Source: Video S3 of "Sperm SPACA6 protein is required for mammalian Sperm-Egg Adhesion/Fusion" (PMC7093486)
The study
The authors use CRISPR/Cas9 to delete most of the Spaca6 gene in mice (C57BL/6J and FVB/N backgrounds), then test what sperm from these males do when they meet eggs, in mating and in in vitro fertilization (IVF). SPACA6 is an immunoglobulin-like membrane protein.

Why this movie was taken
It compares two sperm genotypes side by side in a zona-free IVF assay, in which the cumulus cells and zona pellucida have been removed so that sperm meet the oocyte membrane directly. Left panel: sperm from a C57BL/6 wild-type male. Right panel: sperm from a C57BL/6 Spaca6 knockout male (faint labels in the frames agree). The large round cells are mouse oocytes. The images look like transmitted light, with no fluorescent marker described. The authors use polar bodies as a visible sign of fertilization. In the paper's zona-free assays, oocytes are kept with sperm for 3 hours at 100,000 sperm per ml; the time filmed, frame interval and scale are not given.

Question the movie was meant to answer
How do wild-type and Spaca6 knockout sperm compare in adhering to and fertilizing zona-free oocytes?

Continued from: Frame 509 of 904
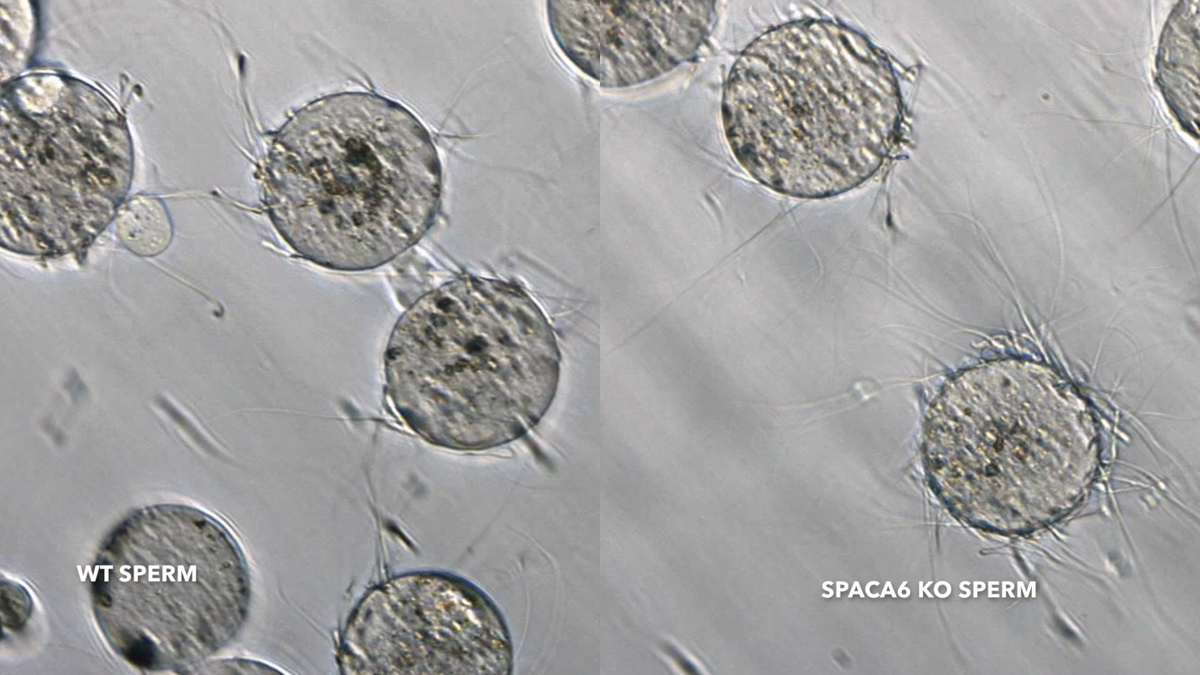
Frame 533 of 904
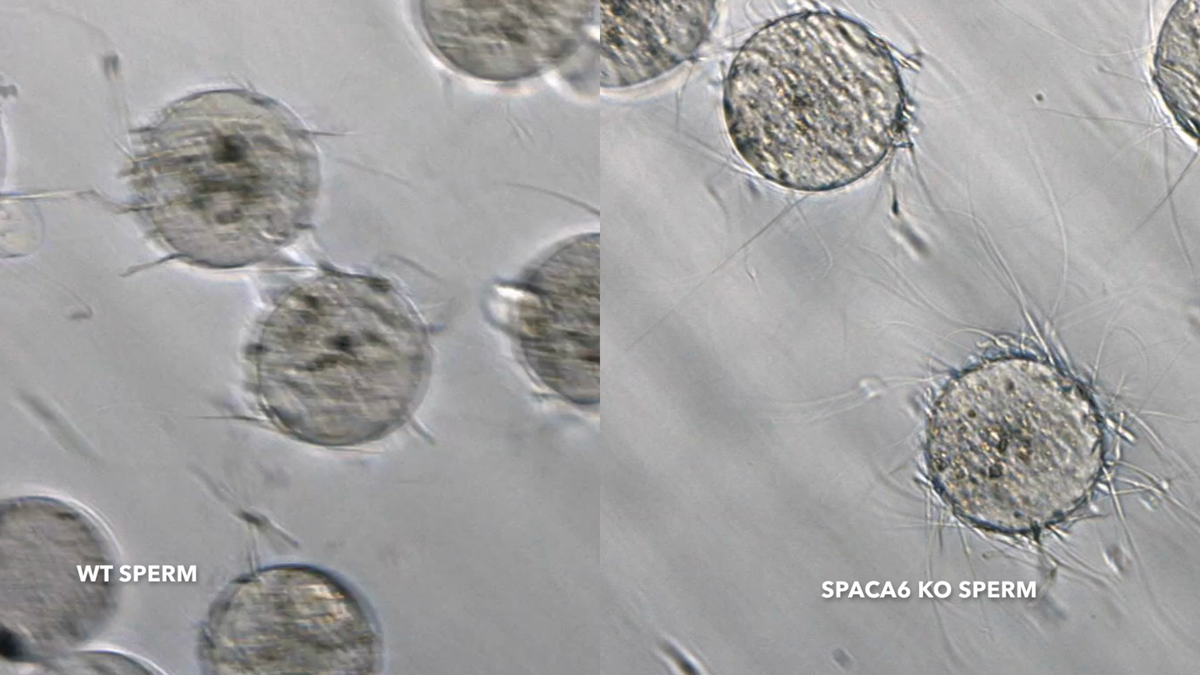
The wild-type group now offers further polar-body candidates: an oocyte newly in view carries a clear, refractile body bulging from its margin, and another, only partly in view, shows a blurred, pale, rounded body at its edge. If these are second polar bodies, wild-type sperm have fused and restarted meiosis there. Like the first candidate, they were already formed when their eggs appeared, so retained first polar bodies or fragments remain possible, and motion blur hides their boundaries. The wild-type eggs and loose sperm travel together, with the dark cytoplasmic clusters keeping their arrangement, so the field moved and the sperm did not drive or turn the eggs.

*Spaca6*-null sperm remain crowded on the lower egg. The tail-held sperm beneath it swings out of focus, leaving only a pale blur where its probable head was, while its base and its neighbours hold. Detachment isn't evident. The loose sperm has reached the flank of the upper egg, out of focus beside the outward-pointing one in its cluster. Neither knockout egg in full view shows a definite polar body, so lasting attachment without visible fertilization still fits.

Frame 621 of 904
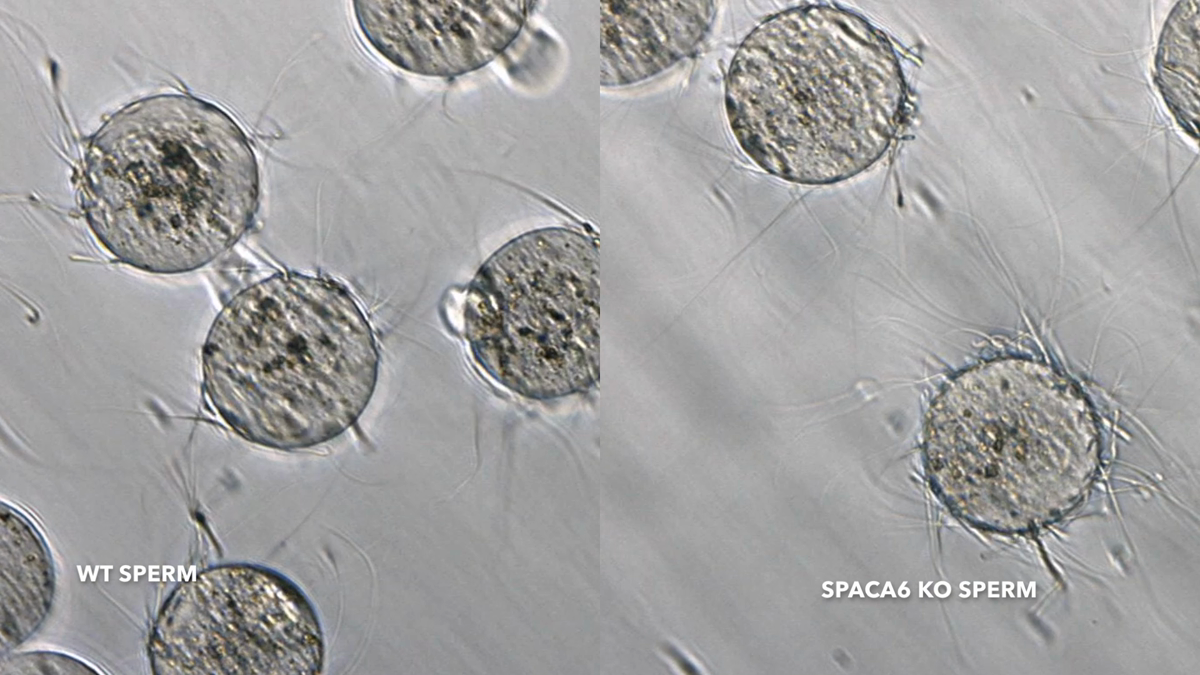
The wild-type group still gives the better, though indirect, signs of fertilization. With motion blur gone, the clear, bulging candidate is a smooth dome pressed against its egg, and a third egg's paler, out-of-focus body shows a rounded outline. If these are second polar bodies, sperm fusion has restarted meiosis in those eggs. None grows or pinches off here, so retained first polar bodies or fragments remain possible. Clear strands bridge two neighbouring eggs, perhaps sperm tails mixed with sticky debris.

Some wild-type sperm near the eggs point their dark, probable head ends away from the membrane. Under the lower bridged egg a short projection pivots about its base, so wild-type sperm are still active. The eggs shift together with the field, without clear turning.

*Spaca6*-null sperm stay crowded on the lower egg. The tail-held sperm beneath it returns to sharper view, its base in place and its probable head still outward. The loose sperm lingers beside the upper egg's cluster without visibly docking. Neither fully visible knockout egg shows a definite polar body.

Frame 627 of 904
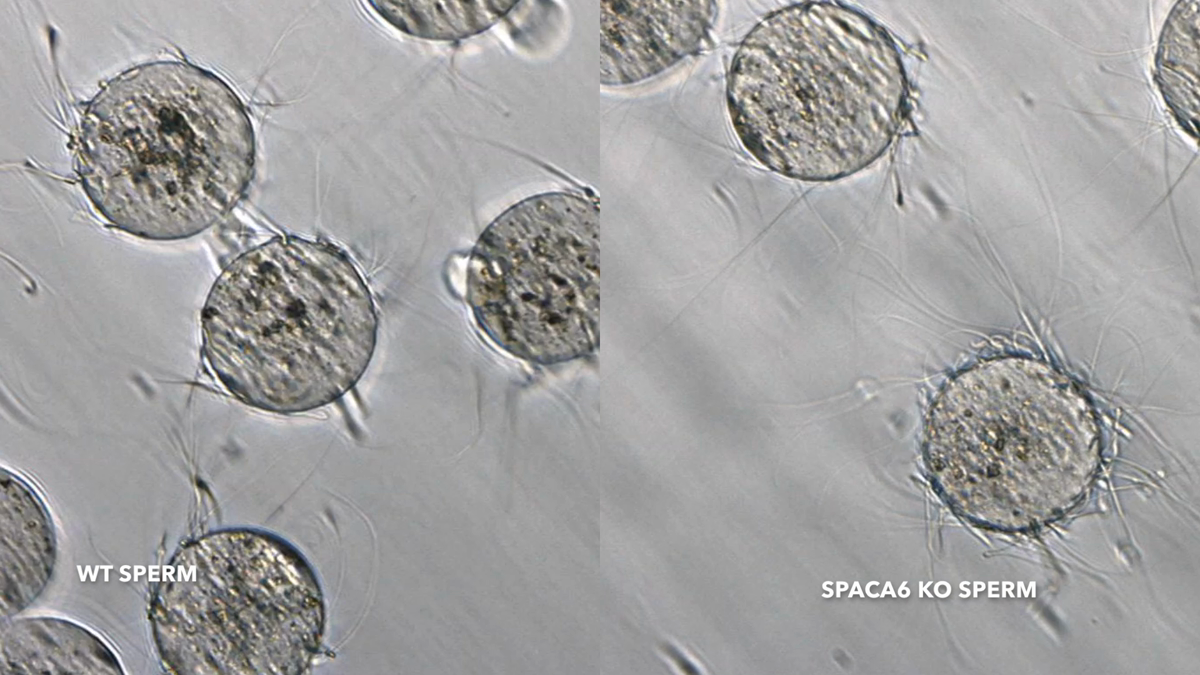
At least one wild-type sperm is still moving, so not every attached sperm has gone quiet as sperm often do around fusion. On the lower of the two bridged eggs, the projection at the underside goes from a short, single stub to a longer, split-looking one. This is probably a beating tail, or two overlapping tails, swinging through focus; which end meets the egg is unclear. The wild-type eggs, the clear strands between two of them and the loose sperm all shift together with the dark cytoplasmic clusters in place, so the field moved. The clear dome stays the same on its egg, neither growing nor pinching off.

Beneath the lower *Spaca6*-null egg, the tail-held sperm fades out of focus within a few frames while neighbouring bases hold, its outward head left as a dark blur. The upper egg shifts slightly while the lower stays put, perhaps nudged by its tails or by flow. No new polar body forms in either group.

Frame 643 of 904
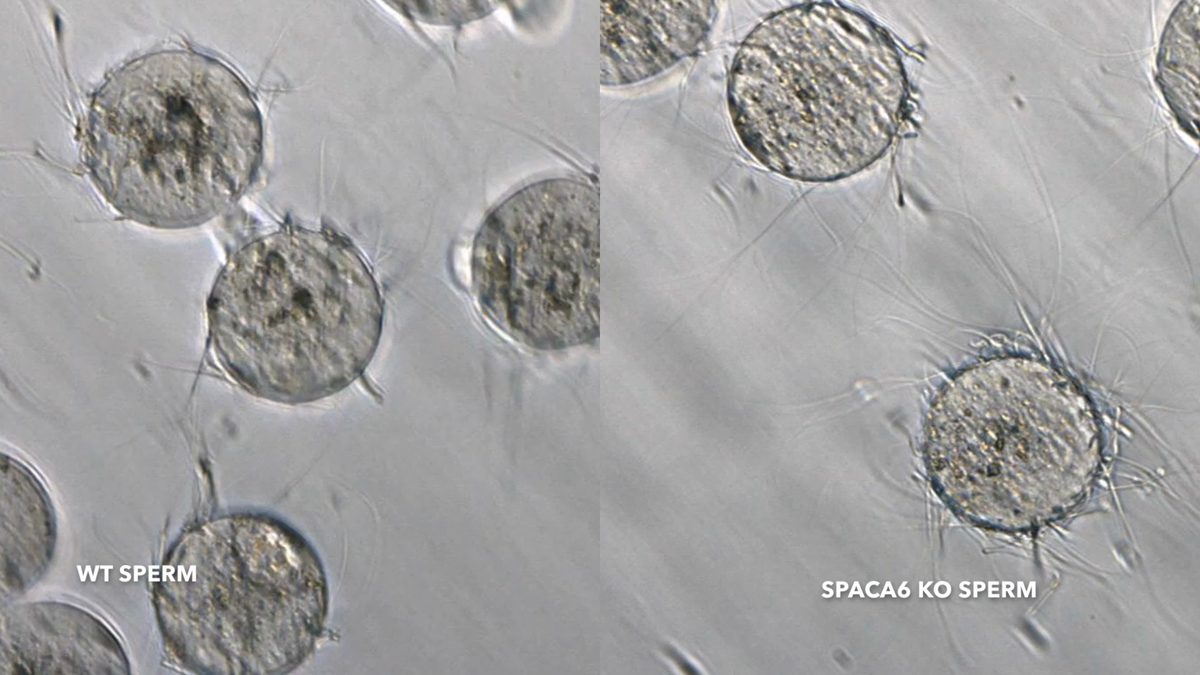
The same wild-type sperm on the lower bridged egg keeps beating while anchored. Its projection narrows from a split-looking form to a single slim stub, then looks forked again, with its base staying at the membrane. This back-and-forth supports a tail, or two overlapping tails, swinging through focus, and shows attached wild-type sperm have not all gone still. That motility alone cannot say whether this sperm has fused. The wild-type eggs and loose sperm shift together with the field, and the stretched cytoplasmic clusters are motion blur, not streaming. The clear dome keeps its size and contact with its egg, so it remains only a polar-body candidate.

The *Spaca6*-null sperm beneath the lower egg sharpens and blurs again, still held at one point on the membrane with its probable head at the free end, while the surrounding fringe holds. The upper egg's smaller cluster also stays put. Repeated swinging without release shows a motile sperm firmly tethered, though by its tail; the fringe around it is the better evidence for adhesion. No knockout egg in full view shows a definite polar body.

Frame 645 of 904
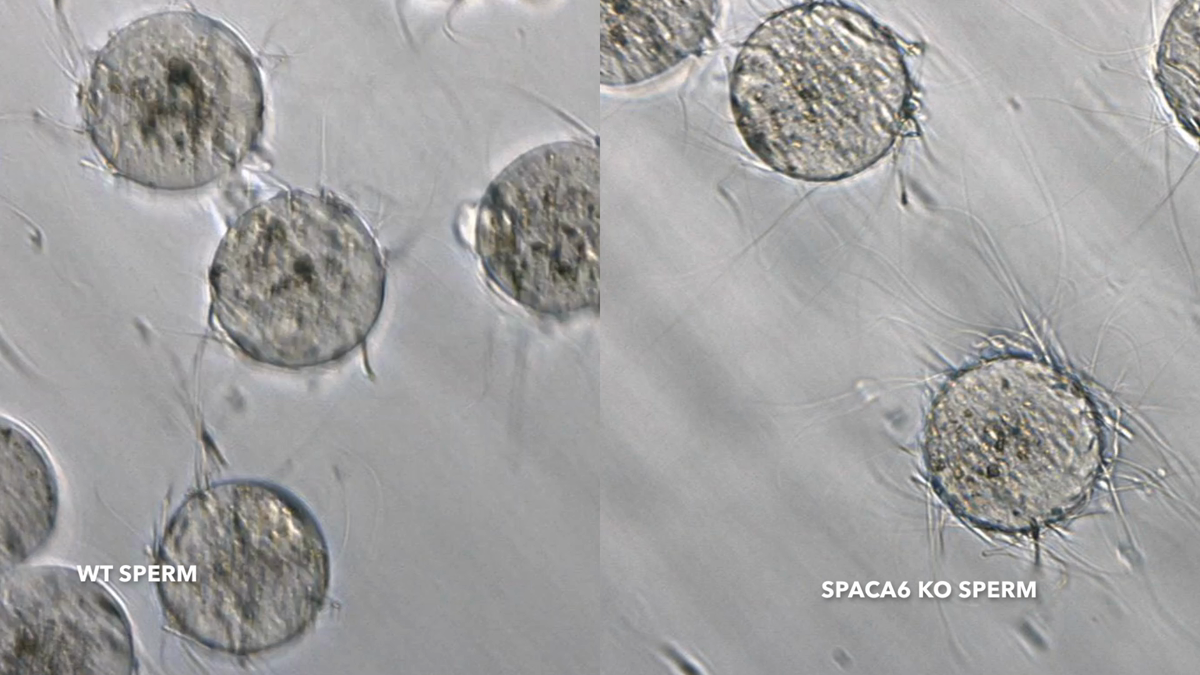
A wild-type sperm on the lower bridged egg is pivoting about its attachment. Its forked-looking projection swings from a slant to nearly straight down and narrows to one slim shaft, while its base stays on the membrane. The egg's dark cytoplasmic clusters keep their orientation, so neither egg rotation nor the shared field shift explains the swing. This adds sideways motion to the earlier evidence of swinging through focus, and fits active beating by an anchored sperm, though flow could bend a passive tail.

The clear dome stays against its egg, and its slightly different outline falls within the motion blur, so it gives no sign of polar-body extrusion. The lowest wild-type egg, now wholly in view, shows scattered tails but no definite polar body, so fertilization is not evident in every wild-type egg.

*Spaca6*-null sperm hold their dense fringe while the tail-held sperm beneath the lower egg shows only the part nearest the membrane sharply, its outward head lying out of focus. Attachment continues, with no new polar body.

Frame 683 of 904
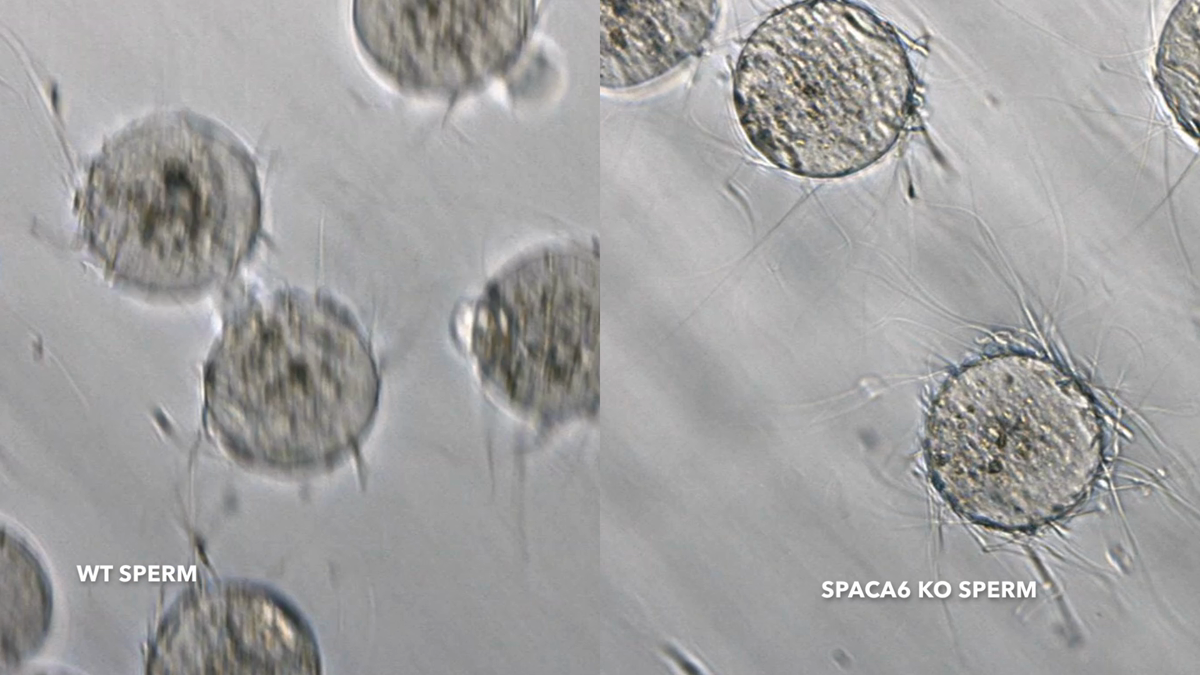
*Spaca6*-null sperm go on beating against the egg without letting go. Beneath the lower egg, the tail-held sperm changes from a short, downward stub to a long, slanted shaft ending in its blurred, probable head, while the dense fringe around it holds. Its apparent shortening was therefore a swing out of focus, not detachment. On the upper egg the cluster stays in place, while the formerly loose sperm moves up along it, its out-of-focus head now lying beside the bound ones. It may be making contact by swimming or drift, but no docking is resolved. Lasting attachment with no definite polar body still fits a block after binding.

The wild-type sperm on the lower bridged egg also keeps pivoting about a fixed base. Late in the interval the wild-type eggs and loose sperm shift together, and this field move brings more of the third egg, with its pale, rounded body, back into view. That body could be a second polar body, implying fusion, but its formation wasn't filmed. The clear dome is unchanged.

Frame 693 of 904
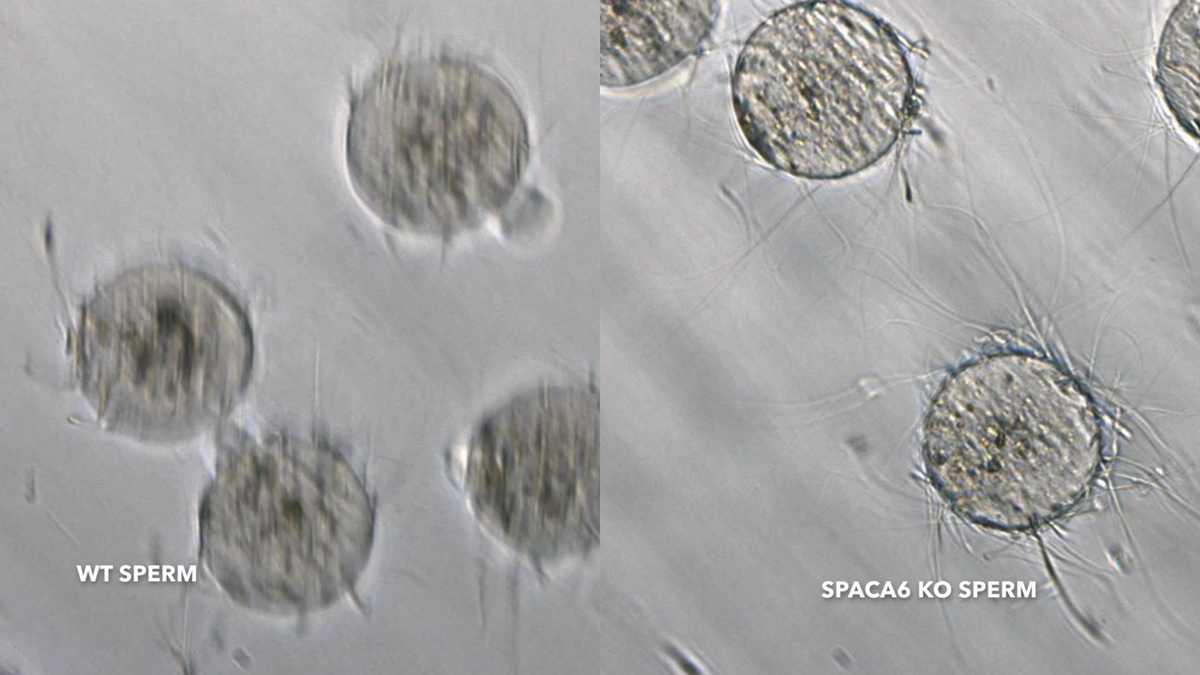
The wild-type group now shows a polar-body candidate together with its whole egg. A smooth, pale body about a third of the egg's width sits against the margin, with a bright junction between them, while only scattered tails mark the rest of the surface. If it is a second polar body, a sperm has fused and restarted meiosis, and the sparse tails would fit my earlier guess of JUNO loss. The body keeps its size and contact throughout, so its formation remains unseen and a retained first polar body is still possible. The wild-type eggs and loose sperm move together, so the field shifted again.

The tail-held *Spaca6*-null sperm beneath the lower egg whips from a blurred slant into a sharp, curved shaft within a few frames, its probable head at the outer end, while its base and the surrounding fringe hold. The swing is quick, and the eggs beside it stay still, which favours active beating over drift. On the upper egg the newly arrived sperm stays beside the cluster. Attachment persists, with no definite polar body on either fully visible knockout egg.

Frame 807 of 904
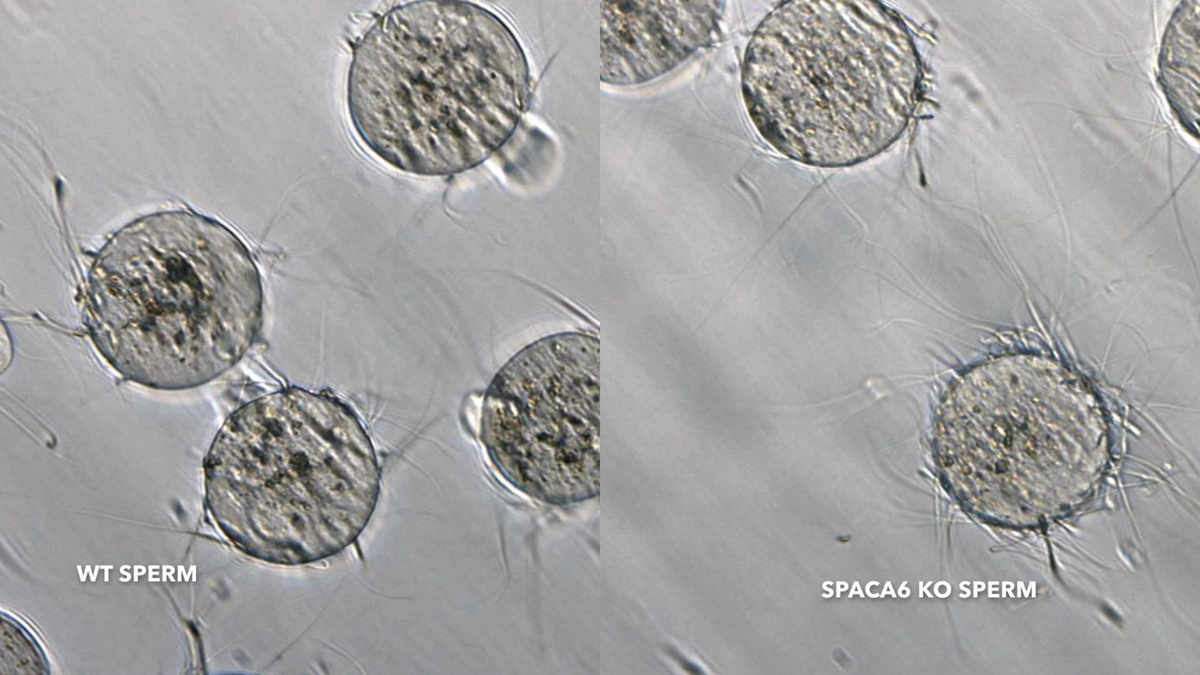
Wild-type sperm prove more numerous on their eggs than motion blur had suggested. As the field shift settles, fine tails come into view around all three neighbouring eggs, so my description of the polar-body egg as only sparsely covered, and the JUNO-loss idea resting on it, should be held more loosely. Their cover is still thinner than the *Spaca6*-null fringe. The polar-body candidate stays against its egg at the same size, and the clear dome also persists, fitting completed meiosis after fusion but without showing either form. Strands between the bridged eggs resolve into straight, parallel lines, probably sperm tails or sticky material.

*Spaca6*-null sperm keep their crowded attachment, while the tail-held sperm beneath the lower egg bends into a long curve with its dark, probable head outward and its base in place. The upper egg drifts slightly away with its cluster still attached, and the newly arrived sperm slides along the cluster's outer side without settling. Neither fully visible knockout egg gains a definite polar body, so binding without evident fertilization continues.

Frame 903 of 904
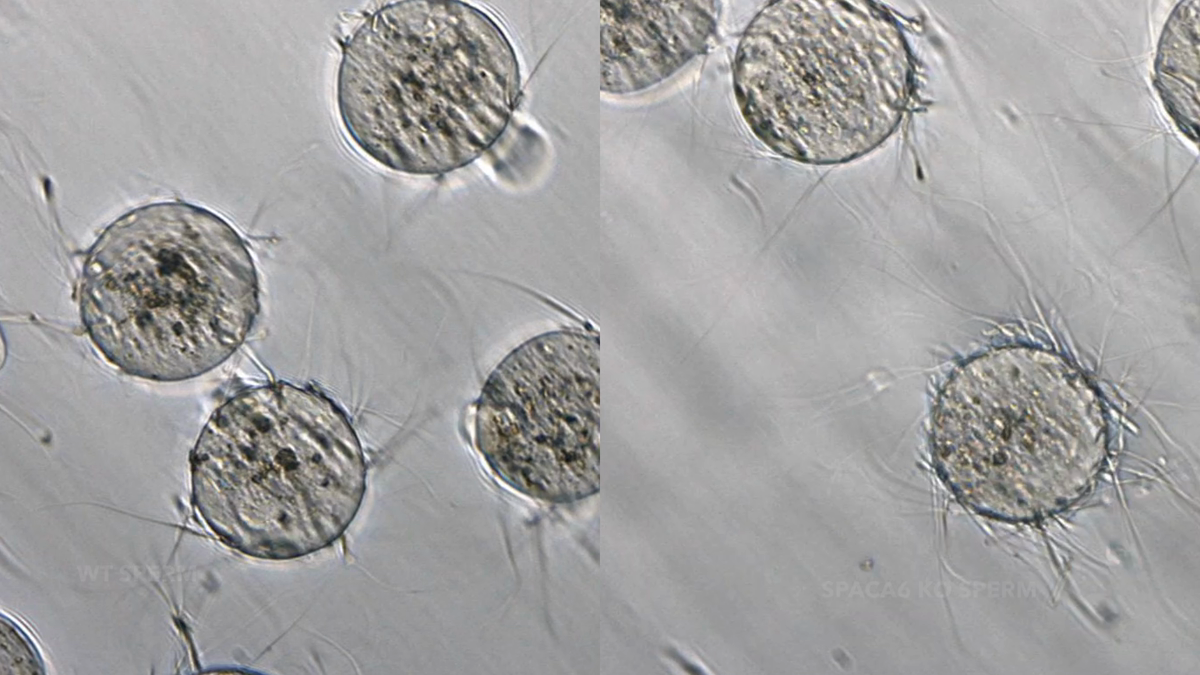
*Spaca6*-null sperm end the movie as they began it: attached to the egg and still moving, with no sign of having fertilized it. The fringe keeps its density around the lower egg, while the tail-held sperm beneath it swings its outward, probable head without leaving its base. A blurred sperm still glides past the upper egg's cluster, which stays attached. Neither egg shows a definite polar body.

Wild-type sperm also stay attached, and the one under the lower bridged egg keeps swinging about its base. The strands between the bridged eggs look thinner, yet the eggs stay equally far apart, which favours a focus change or slight roll over a broken link. The polar-body candidate and clear dome persist unchanged.

Together this fits SPACA6 acting after adhesion, probably at membrane fusion. In another study, *Spaca6*-null and control sperm bound zona-free eggs equally, but about 0.07 against 1.6 sperm fused per egg (PMC7261011). In later work, AlphaFold modelling groups SPACA6 with IZUMO1 and TMEM81 (PMC11052572), perhaps explaining why binding alone is not enough. Because no fusion or polar-body extrusion was filmed, the movie supports that step but does not prove it.

